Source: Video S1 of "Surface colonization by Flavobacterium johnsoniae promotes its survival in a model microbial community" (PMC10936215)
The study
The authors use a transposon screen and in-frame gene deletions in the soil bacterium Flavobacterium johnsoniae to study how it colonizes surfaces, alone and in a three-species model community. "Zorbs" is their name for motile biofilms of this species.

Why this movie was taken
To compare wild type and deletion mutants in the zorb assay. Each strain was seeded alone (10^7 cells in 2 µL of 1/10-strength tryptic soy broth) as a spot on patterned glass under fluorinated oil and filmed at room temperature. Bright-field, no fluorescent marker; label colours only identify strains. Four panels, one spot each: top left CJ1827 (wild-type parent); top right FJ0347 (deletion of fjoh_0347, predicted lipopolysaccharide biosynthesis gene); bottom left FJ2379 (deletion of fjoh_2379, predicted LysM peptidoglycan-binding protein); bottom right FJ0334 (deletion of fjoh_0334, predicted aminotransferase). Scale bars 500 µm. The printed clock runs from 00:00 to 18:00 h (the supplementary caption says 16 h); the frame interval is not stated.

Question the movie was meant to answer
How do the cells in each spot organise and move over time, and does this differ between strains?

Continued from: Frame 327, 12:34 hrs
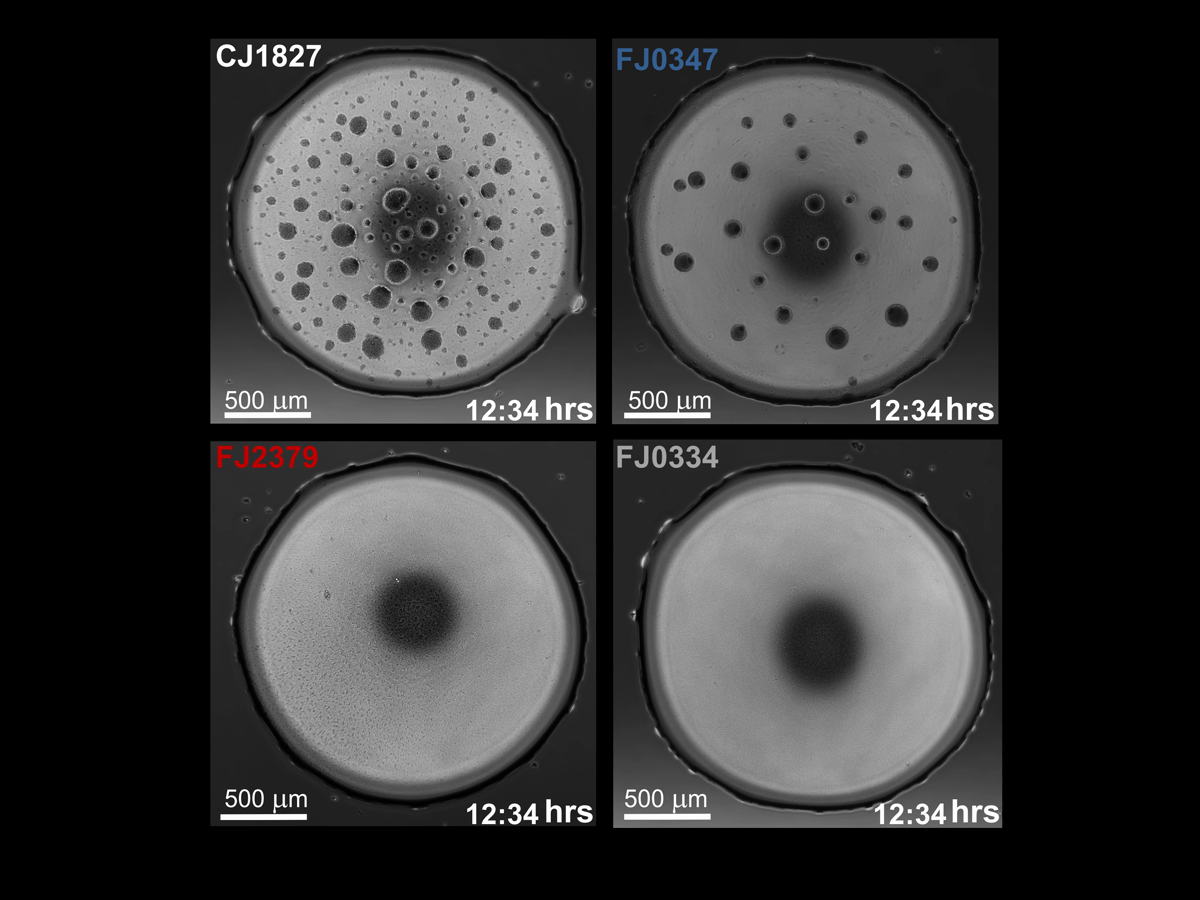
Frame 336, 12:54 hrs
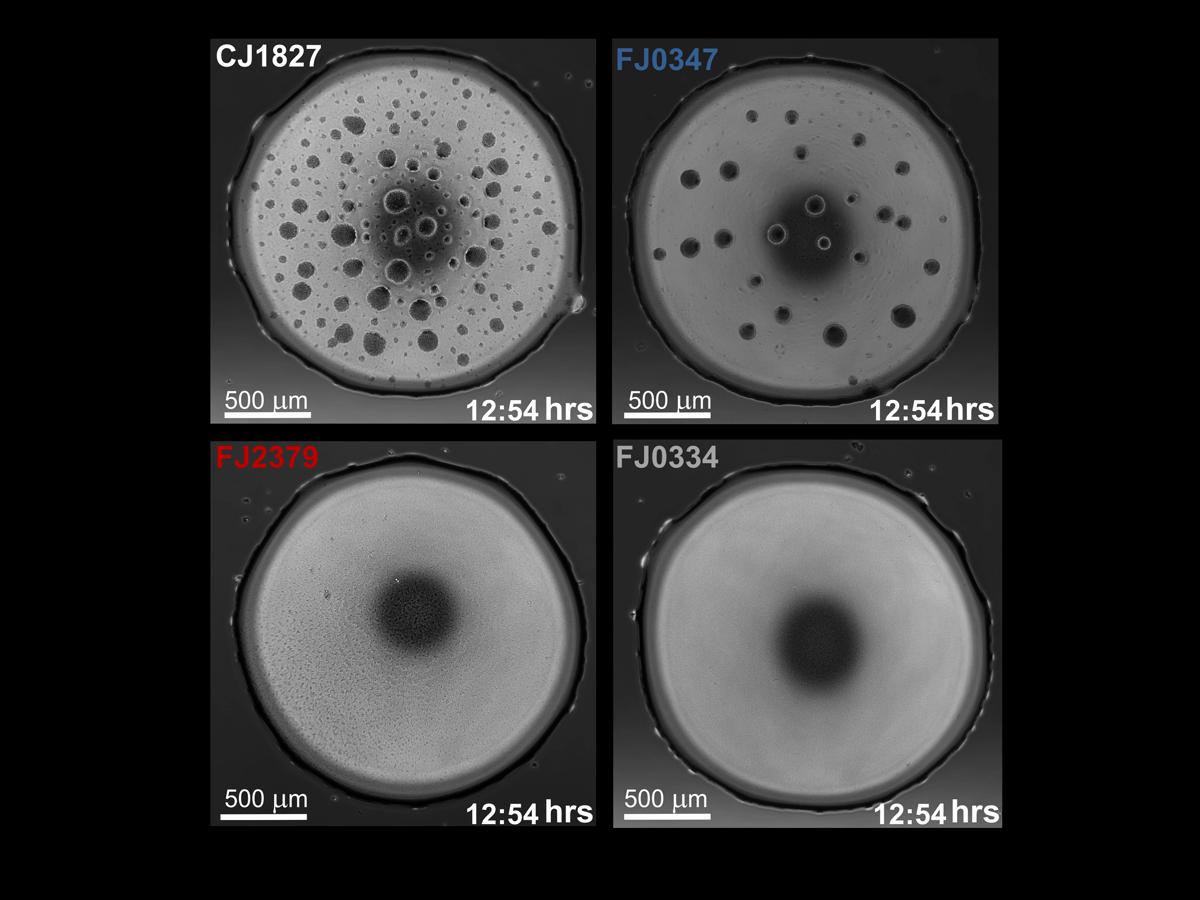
FJ0347 cells keep rearranging quickly after contact, so their zorbs still fuse and round up. Two neighbours at upper left, about 100 µm apart centre to centre, are replaced at 12:43 by one round body; the exposures, ten minutes apart, do not catch the contact itself. Left of the disc, one zorb leaves its small outer neighbour while another approaches from the disc side, closing that gap from roughly 350 to 210 µm. These unequal shifts again favour independent traction over shared flow. By 12:54 a new crop of small clumps is also appearing in the open areas between these zorbs, so cells left outside them have begun to nucleate afresh.

Wild-type islands mostly grow by taking in small satellites. Large islands at upper left and lower left gain lobes where a smaller neighbour had been, while the lobed island above the disc continues to round. Cohesion probably pulls a satellite in once edges touch, with little travel by the larger mass.

FJ2379 clumps, densest at lower left, coarsen a little further but build no large zorbs, so their cells probably recruit or bind one another slowly. FJ0334 remains dispersed.

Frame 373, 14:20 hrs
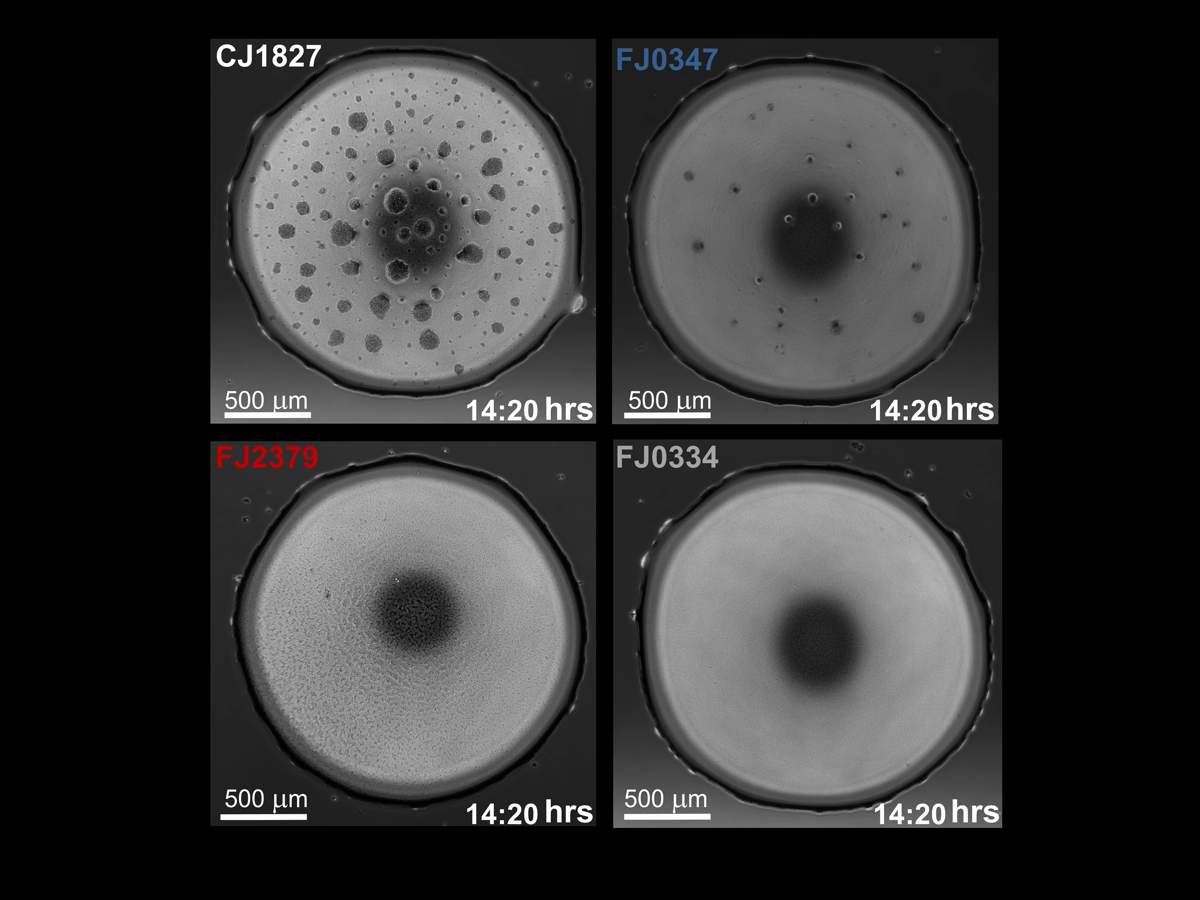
FJ0347 cells switch from building to dispersing. Two zorbs left of the disc fuse by 13:13, and the new crop of small clumps multiplies across the drop to about 70 by 13:25–13:34. From about 13:40 everything shrinks together, mostly in place. The small clumps are nearly gone by 14:04, and the largest zorb falls from roughly 160 to 85 µm across. Loss this fast, without fusion to account for it, suggests cells leaving. The drop between zorbs darkens by about 5% meanwhile, which fits released cells scattering light better than lysis.

Wild-type zorbs begin to disperse in the same half hour, only more slowly: they turn ragged, their footprint falls by about a quarter from its 13:04–13:13 peak, and zorbs once 130 µm wide lose 10–20 µm.

Such synchrony points to a shared cue. The FJ0334 and FJ2379 drops, which had darkened steadily for hours, level off by about 13:00–13:30, so growth has probably stopped; exhausted nutrients or oxygen may then make cells cut or shed their bonds.

FJ2379 clumps nonetheless coarsen and spread, with ripples beside the disc, so its cells are still assembling. FJ0334 remains dispersed, though its own earlier darkening suggests it grew.

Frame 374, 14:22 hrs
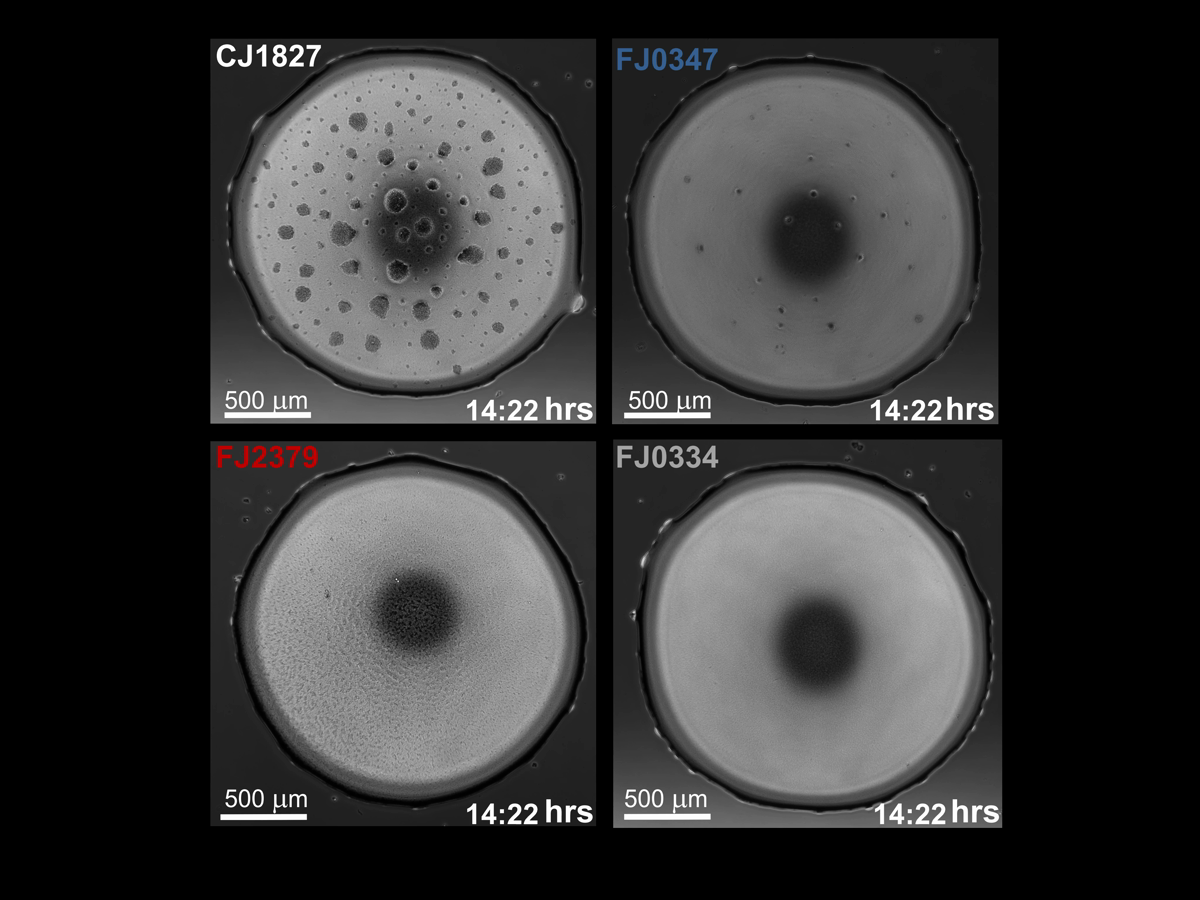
FJ0347 zorbs are still losing cells, so the dispersal continues. Over the roughly ten minutes between these two exposures, the large zorbs left of the disc and below it shrink from about 85 to 50 µm across, losing some 60% of their footprint, while others at upper left and lower right turn paler as well as smaller. Most stay close to where they were, and the shrinkage is widespread, so fusion or movement out of view cannot explain it. The dense remnants suggest loss from the edge inward, whereas the paling ones are probably thinning or loosening throughout. Cells may be gliding away as their bonds weaken, though single cells are not resolved.

Wild-type zorbs also lose cells in this step, but far less: their total footprint falls by about 10% and most large ones narrow by about 5 µm. The same loosening is therefore under way at several-fold lower speed, perhaps because their matrix or grip on the glass holds cells more tightly. FJ2379 retains its fine clumps, and FJ0334 remains dispersed, with no visible change in either.

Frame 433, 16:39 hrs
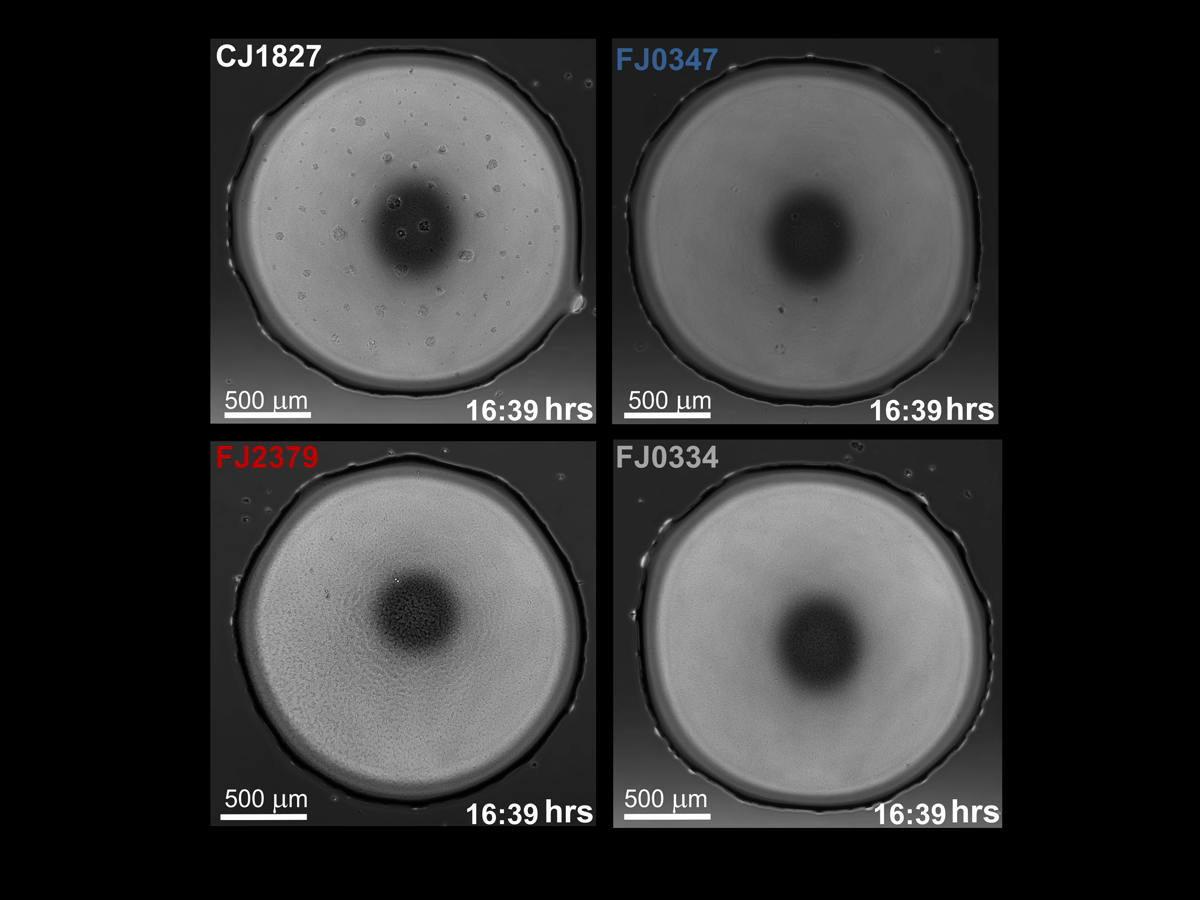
Wild-type zorbs continue the dispersal that began near 13:40. They shrink and pale across the drop, steadily until about 15:50 and then slowly, until the footprint is down by nearly 90%; zorbs 115–145 µm wide at 14:22 end at roughly 55 µm or less, and many small ones vanish. They hold their positions without fusing, so cells are probably leaving as adhesins or matrix bonds are cut or shed; lysis remains possible. The pale, grainy remnants may be matrix with the most tightly held cells.

FJ0347 zorbs are almost gone by 14:43, apart from a few specks. Wild type thus starts to disperse at nearly the same time but takes more than two hours against FJ0347's one: dispersal does not require this deletion, which seems to speed it rather than advance it. FJ2379 clumps hold until about 15:20, then soften and fade, so their assembly reverses before mature zorbs form. Because they formed six hours later than wild type's, a shared environmental cue such as nutrient or oxygen depletion seems likelier than aggregate age. FJ0334 cells have still formed no zorbs, although a very fine grain starts to appear in their drop after about 16:20.

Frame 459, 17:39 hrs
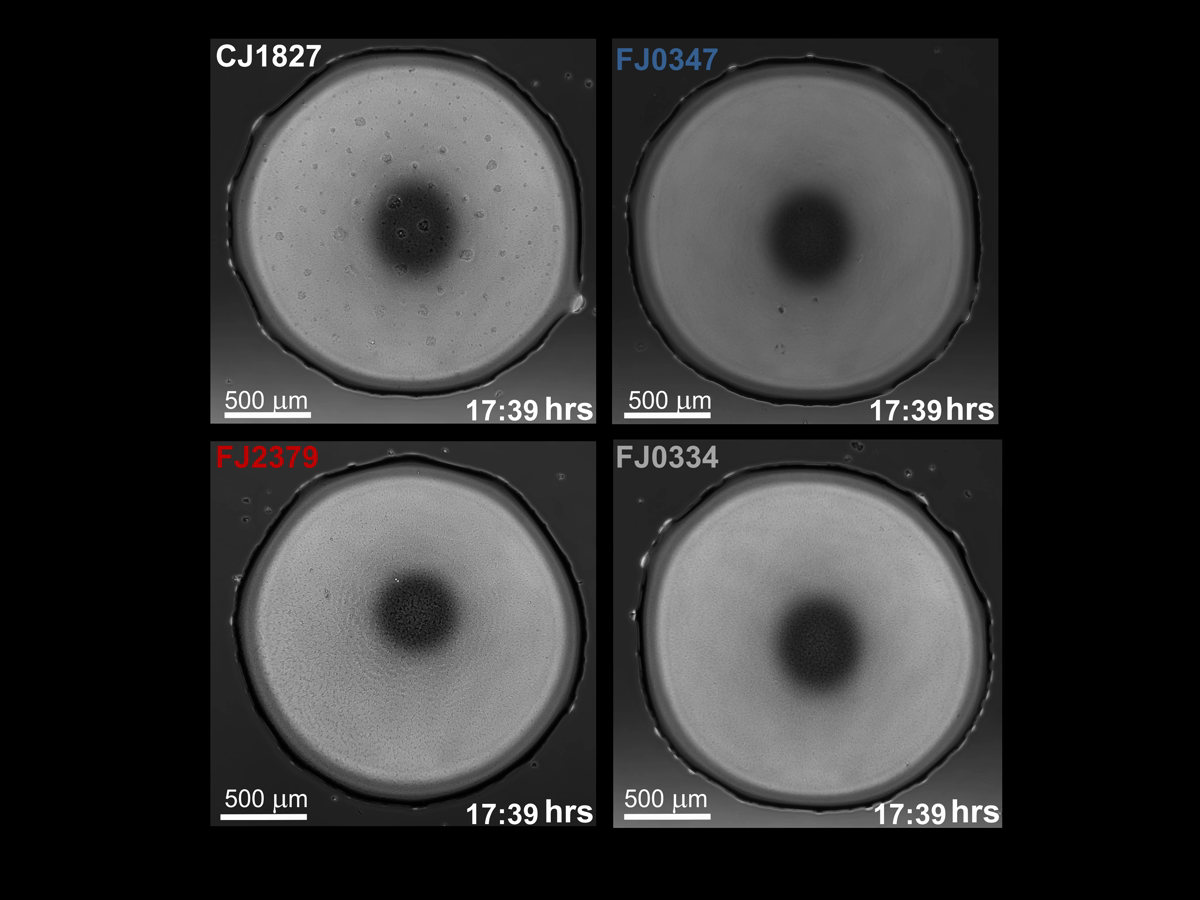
FJ0334 cells make their first visible change. A very fine, speckled grain, at the limit of resolution, strengthens across the whole drop until about 17:20 and then holds, while debris outside stays equally sharp, so a focus shift is unlikely. It comes some ten hours after wild type clumped and stays far short of zorbs. It may be micro-clumps, but settling or a change in cell shape after growth stops would look similar.

Wild-type dispersal has almost run its course. The remnants of CJ1827 zorbs keep their positions and nearly their size, with only slight further paling, and may be matrix with tightly bound or inactive cells. None travels or fuses. A similar fine grain returns between them, so whatever causes it is not peculiar to FJ0334.

FJ0347 loses its last faint bodies over and around the disc; the few specks below it do not change and may be debris. Losing this gene therefore leaves far less residue than in wild type, perhaps because its zorbs held less matrix or gripped the glass less firmly. FJ2379 clumps and ripples keep softening, most clearly at lower left, which fits cells loosening and spreading evenly again.

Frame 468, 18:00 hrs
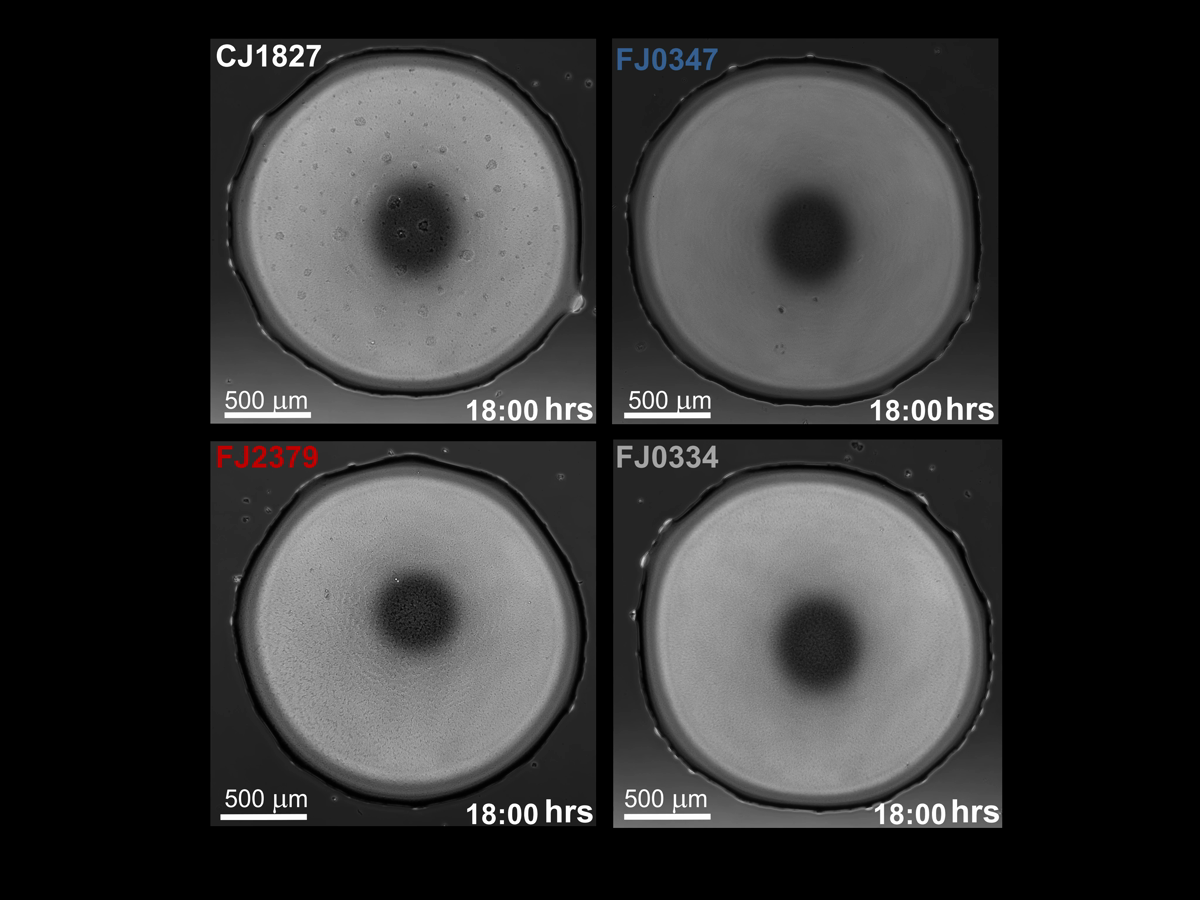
All four populations are now close to static, so the cycle of assembly and dispersal seems to have ended for wild type and FJ0347. Over these 21 minutes the CJ1827 remnants keep their positions, size and grainy texture, with no regrowth, travel or fusion. The fine grain between them strengthens slightly, but released cells are not rebuilding zorbs, as expected if the nutrients, oxygen or adhesins needed for cohesion are still lacking. FJ0347 makes no new zorbs, and its few specks stay put.

FJ2379 still shows fine grain at lower left and faint ripples beside the disc, slightly softer than before, so its loosening continues slowly. FJ0334 ends without ever having built a visible zorb: the drop-wide grain that appeared in the last two hours has stopped increasing. Its drop darkened over the first 13 hours about as much as FJ2379's, so a complete block in growth is unlikely; whether the deletion blocks adhesion, gliding or both cannot be told from this movie.

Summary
*Flavobacterium johnsoniae* cells in a closed drop pass from a dispersed population to motile aggregates and back. In other work, they glide using surface adhesins exported by the type IX secretion system, and zorbs fail without the gliding machinery (PMC8481357); here, lasting bonds between cells probably turn gliding into group movement. All strains look even for over five hours. Wild-type cells clump from about 05:20–05:30, build ragged islands by 08:52, then fuse and round them into compact zorbs by 10:36–12:54, while small new clumps multiply between them. FJ0347 starts within half an hour of wild type and ends with fewer, rounder zorbs that travel and fuse more, plus a late crop of small clumps (12:54–13:34). FJ2379 forms only fine clumps, clear by 12:34, and FJ0334 forms no visible zorbs, only a fine grain after 16:20. Assembly then reverses: from about 13:40 both FJ0347 and wild-type zorbs shrink. FJ0347 is nearly gone by 14:43, while wild type takes until about 16:00 and leaves pale remnants at 18:00. Dwindling nutrients or oxygen may loosen the bonds, though the movie measures neither.

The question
The strains clearly differ. Wild-type cells nucleate at many sites (06:35), then merge and round their zorbs, which mostly stay in place (10:36, 12:54; typically about 1 µm per minute). FJ0347 cells also make zorbs, but fewer, smoother and two to three times faster ones that disperse more quickly once dispersal begins. FJ2379 cells clump about six hours late, most densely at one side (12:54), and never build large zorbs. FJ0334 cells never build zorbs, yet their drop darkens like FJ2379's, so they probably grow. The movie answers the question only partly: organisation and zorb movement are clear, but single-cell gliding and adhesion are unresolved and growth is only inferred. Exposures come every ten minutes, so fast moves and contacts are missed, and with one drop per strain and no complementation, variation between drops cannot be excluded.

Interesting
1. FJ0347 and wild-type zorbs start to disperse at almost the same time, about 13:40, just as the darkening of the FJ0334 and FJ2379 drops levels off; FJ0347 finishes in an hour, wild type in over two. This suggests a shared cue, such as nutrient or oxygen loss when growth stops. I am confident of the shared onset and different rates, less so of the cue. Test: oxygen sensors, fresh medium midway, and live/dead staining to separate release from lysis.

2. FJ0347 zorbs travel further than wild-type ones, round up within about ten minutes of fusing and leave almost no residue; the last specks match ones present at 00:00. Disrupting another predicted O-antigen gene, fjoh_0352, also made zorbs hyper-motile and hyper-merging (PMC8481357), so altered lipopolysaccharide may strengthen cohesion relative to grip on glass. I am moderately confident of the difference, but the mechanism is a guess. Test: complementation, detachment under flow, and matrix staining.

3. Faint concentric ripples surround the centre in FJ0347 (06:35, 10:36) and later FJ2379 (18:00). They could be aligned or buckled cell layers; confidence is low because the curved drop may contribute optically. Test: confocal imaging of fluorescent cells, with a non-gliding mutant for comparison.

